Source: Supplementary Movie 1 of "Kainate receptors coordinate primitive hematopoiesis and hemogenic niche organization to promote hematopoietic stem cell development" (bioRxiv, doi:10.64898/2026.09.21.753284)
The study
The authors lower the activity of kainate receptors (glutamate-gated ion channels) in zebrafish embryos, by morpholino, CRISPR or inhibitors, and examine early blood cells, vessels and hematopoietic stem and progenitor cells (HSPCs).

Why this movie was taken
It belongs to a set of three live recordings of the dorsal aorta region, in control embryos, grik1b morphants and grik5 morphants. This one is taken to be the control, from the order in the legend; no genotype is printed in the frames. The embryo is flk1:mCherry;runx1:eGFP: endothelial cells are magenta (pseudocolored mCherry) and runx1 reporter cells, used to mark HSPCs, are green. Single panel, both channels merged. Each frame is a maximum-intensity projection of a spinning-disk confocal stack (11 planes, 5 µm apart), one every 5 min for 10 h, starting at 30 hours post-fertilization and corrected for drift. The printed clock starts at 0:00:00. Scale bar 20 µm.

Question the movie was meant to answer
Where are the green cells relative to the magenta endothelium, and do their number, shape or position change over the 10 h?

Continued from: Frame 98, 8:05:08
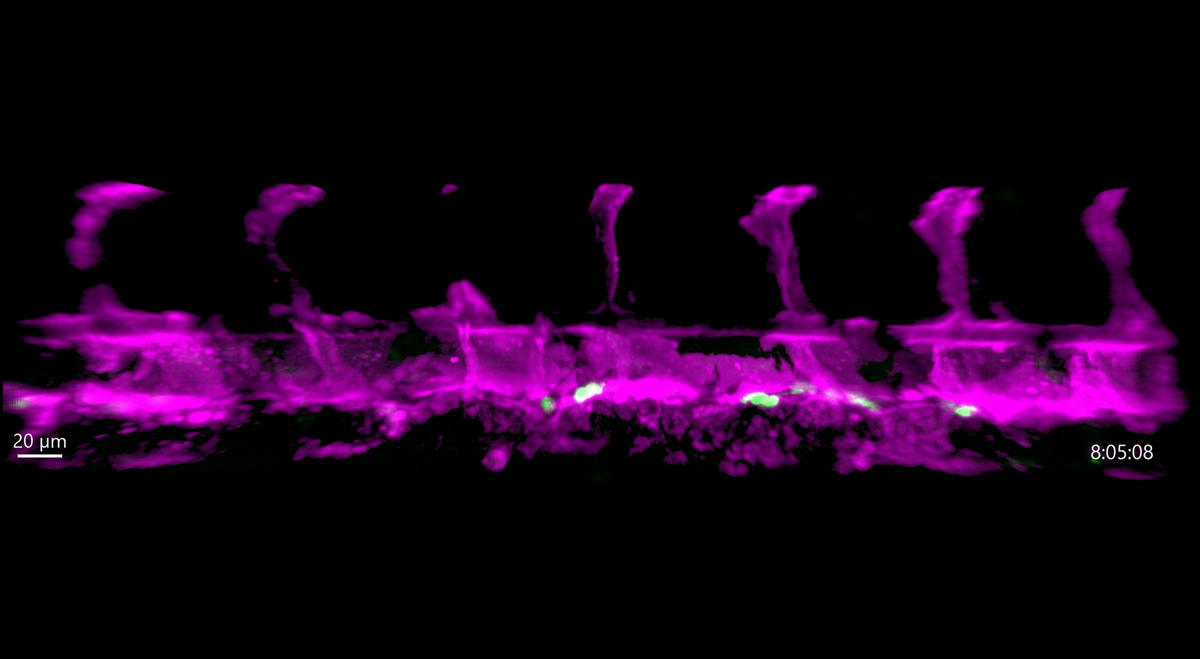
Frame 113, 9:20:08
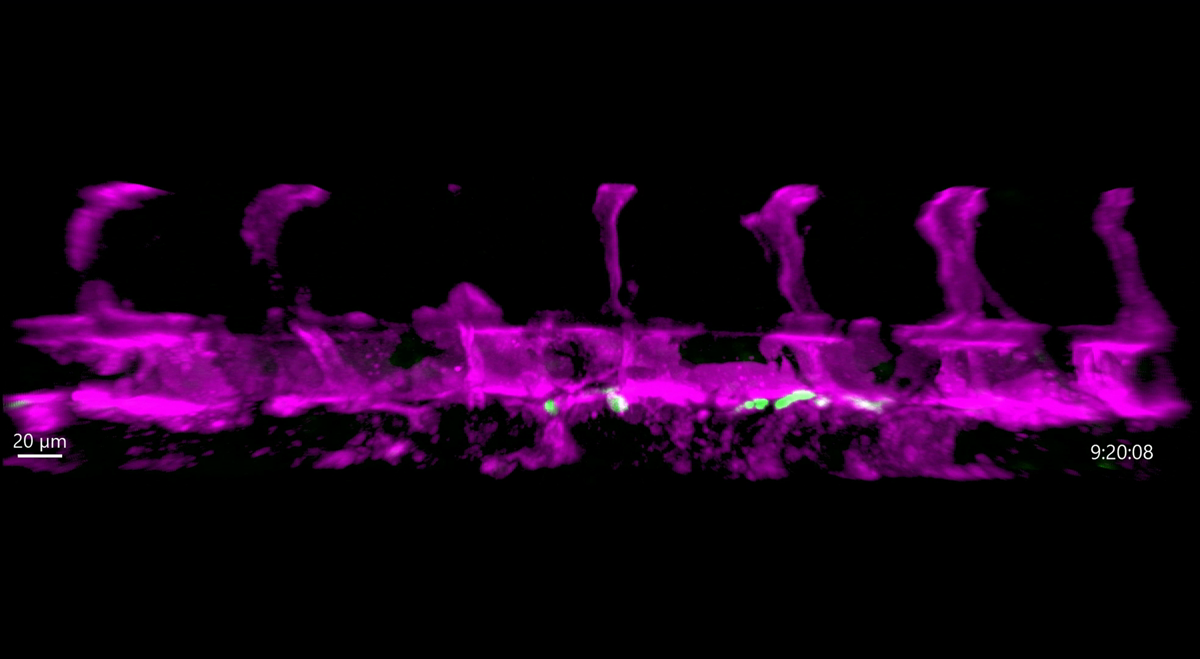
One hemogenic cell in the central group now bends below the aortic floor, the clearest exit from the wall since the first hour. The joined body separates by 8:40 into a flk1-poor cell and a strongly flk1-positive one, then they overlap again by 8:50. At 9:05 fine reporter-positive extensions reach dorsally; by 9:10 a flk1-positive, runx1 reporter cell protrudes ventrally, and by 9:20 it is rounded beneath the floor, leaving only a thin, faint reporter streak behind. An hour of reshaping thus precedes a move lasting minutes, but it is still touching the wall.

To the right, the large body gives way to small bodies beside a long, flat cell, probably neighbours rearranging. Farther right, the bright, flk1-positive cell fades between 8:55 and 9:00 to a faint spot in the same place, which suggests movement in depth as much as exit. Beside it, a dim floor neighbour is replaced at 9:05 by a bright, round, flk1-poor cell about 5 µm lower, which is gone by 9:10. This looks like a cell dropping from the floor and leaving, although a passing cell could do the same.

Several round reporter cells appear only at 9:10, over the aorta and in the vein, probably circulating blood cells. Reporter signal returns at the far left by 8:20, so the fading I read there as likely release may have been a depth change.

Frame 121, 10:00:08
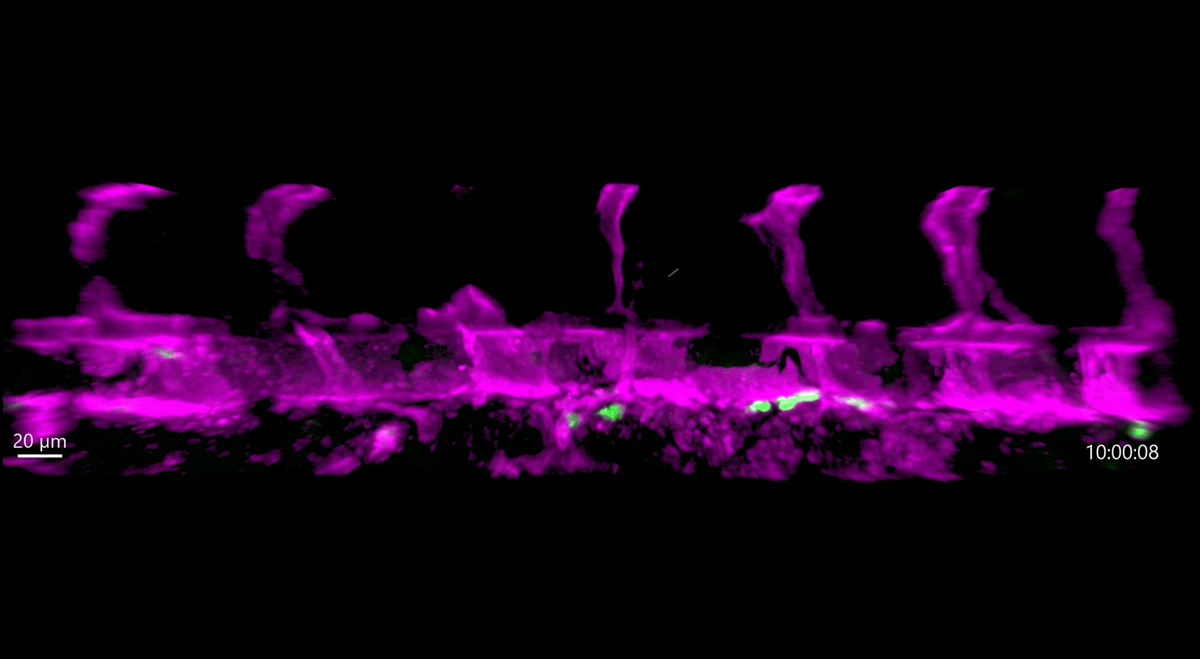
The hemogenic cell that bent out at 9:20 stays beneath the aortic floor for 40 minutes. Its flk1 overlap weakens as it becomes irregular, consistent with clearing the wall; a faint reporter streak remains in the floor above it, and it has not visibly entered the vein. Its flk1-poor companion stretches ventrally by 9:35, compacts by 9:45, then lies deeper and closer to it, showing motility in the subaortic space.

Farther right, reporter signal returns from 9:25 at the spot where a flk1-positive cell had faded at 9:00, and a full-sized cell lies there by 9:30. This is too abrupt for new runx1 activation and is probably the same cell coming back into the imaged depth, so its earlier loss need not have been release. It rounds and drops slightly by 9:55, then is lost within five minutes, when a similar cell appears about 65 µm away. Release into venous flow is plausible, but identity is unproven.

Beneath the left floor, a flk1-positive, reporter-negative cell elongates ventrally, separates by 9:45 and is gone by 9:55. It may be venous endothelial or myeloid, so departure alone does not identify an HSPC. The long flat reporter cell remains in the floor, so emergence is still incomplete and unsynchronised after ten hours.

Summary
Definitive blood stem cells arise from hemogenic endothelium in the aortic floor. In earlier zebrafish work, runx1-expressing cells bend out of the wall into the subaortic space, then enter the vein. At 0:00 about ten runx1 reporter cells or groups already lay mostly along the boundary between aorta and vein, several flat and flk1-positive. Between 0:45 and 0:55 one squeezed out below the floor. It stayed for over four hours, moved along the aorta by 5:35 and was missing by 5:45. On the right, two cells hanging below the floor were lost in turn by 2:50 and 3:00, probably released. Another lay within the projected vein from 5:00, moved back toward the floor and was lost by 6:40. After long reshaping, a central cell bent below the floor between 9:10 and 9:20 and remained there at 10:00. Some floor cells may also have divided (4:55, 6:10). Sites acted independently. No cell was followed unambiguously from wall to circulation, so the final steps remain inferred.

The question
The movie answers partly. Position is clearest: reporter cells concentrate along the aortic floor throughout, with some just beneath it (3:40, 5:25, 10:00). Only occasional cells lie over the aorta or within the projected vein, where the projection cannot separate lumen, wall and outside. Shape changes clearly, between flat, round and lobed, but without a one-way progression. Number is uncertain: about ten cells or groups at 0:00 and roughly six or seven at 8:05 and 10:00. Total reporter area roughly halves, through departures, dimming or depth changes, with no sustained increase. Touching cells, passing blood cells and movement in depth prevent a reliable count of births or exits. The two companion recordings start with less than half this reporter area, but one embryo each, with unknown display settings, cannot establish an effect of kainate receptors.

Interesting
1. Residence beneath the floor varies: one emerged cell lingered for over four hours, while others were lost within minutes to about half an hour of hanging below it (1:05, 2:50, 3:00, 9:10). A subaortic niche may retain some cells, or venous entry may be limiting. I am fairly confident of the long delay, less of its cause and of the quick exits. Photoconverting single cells and imaging stromal or macrophage contacts would test this.

2. Rounding need not mean exit. A sphere at 4:45 formed a waist and lay flat by 5:00, and a two-lobed cell pinched apart at 6:10 with its reporter area conserved, as in division. Emerging cells divide in other zebrafish work and then leave as pairs [PMC11136496]. Confidence is moderate, because overlapping cells can mimic division. Nuclear and membrane reporters with faster, thinner sections would distinguish these.

3. The aortic profile deepens as its floor descends while the roof stays nearly level, from roughly 15–24 to 28–40 µm depending on position, and much of the vein changes from a near-continuous sheet to a perforated mesh (0:00, 5:25, 10:00). Vessel remodelling could alter flow and the space available to emerging cells. Confidence in the cause is low: embryo rotation, depth drift or phototoxicity could contribute, and gaps in the aortic wall at 8:05 add to that doubt. Lumen dye, three-dimensional reconstruction and embryos imaged only at the endpoints would test it.

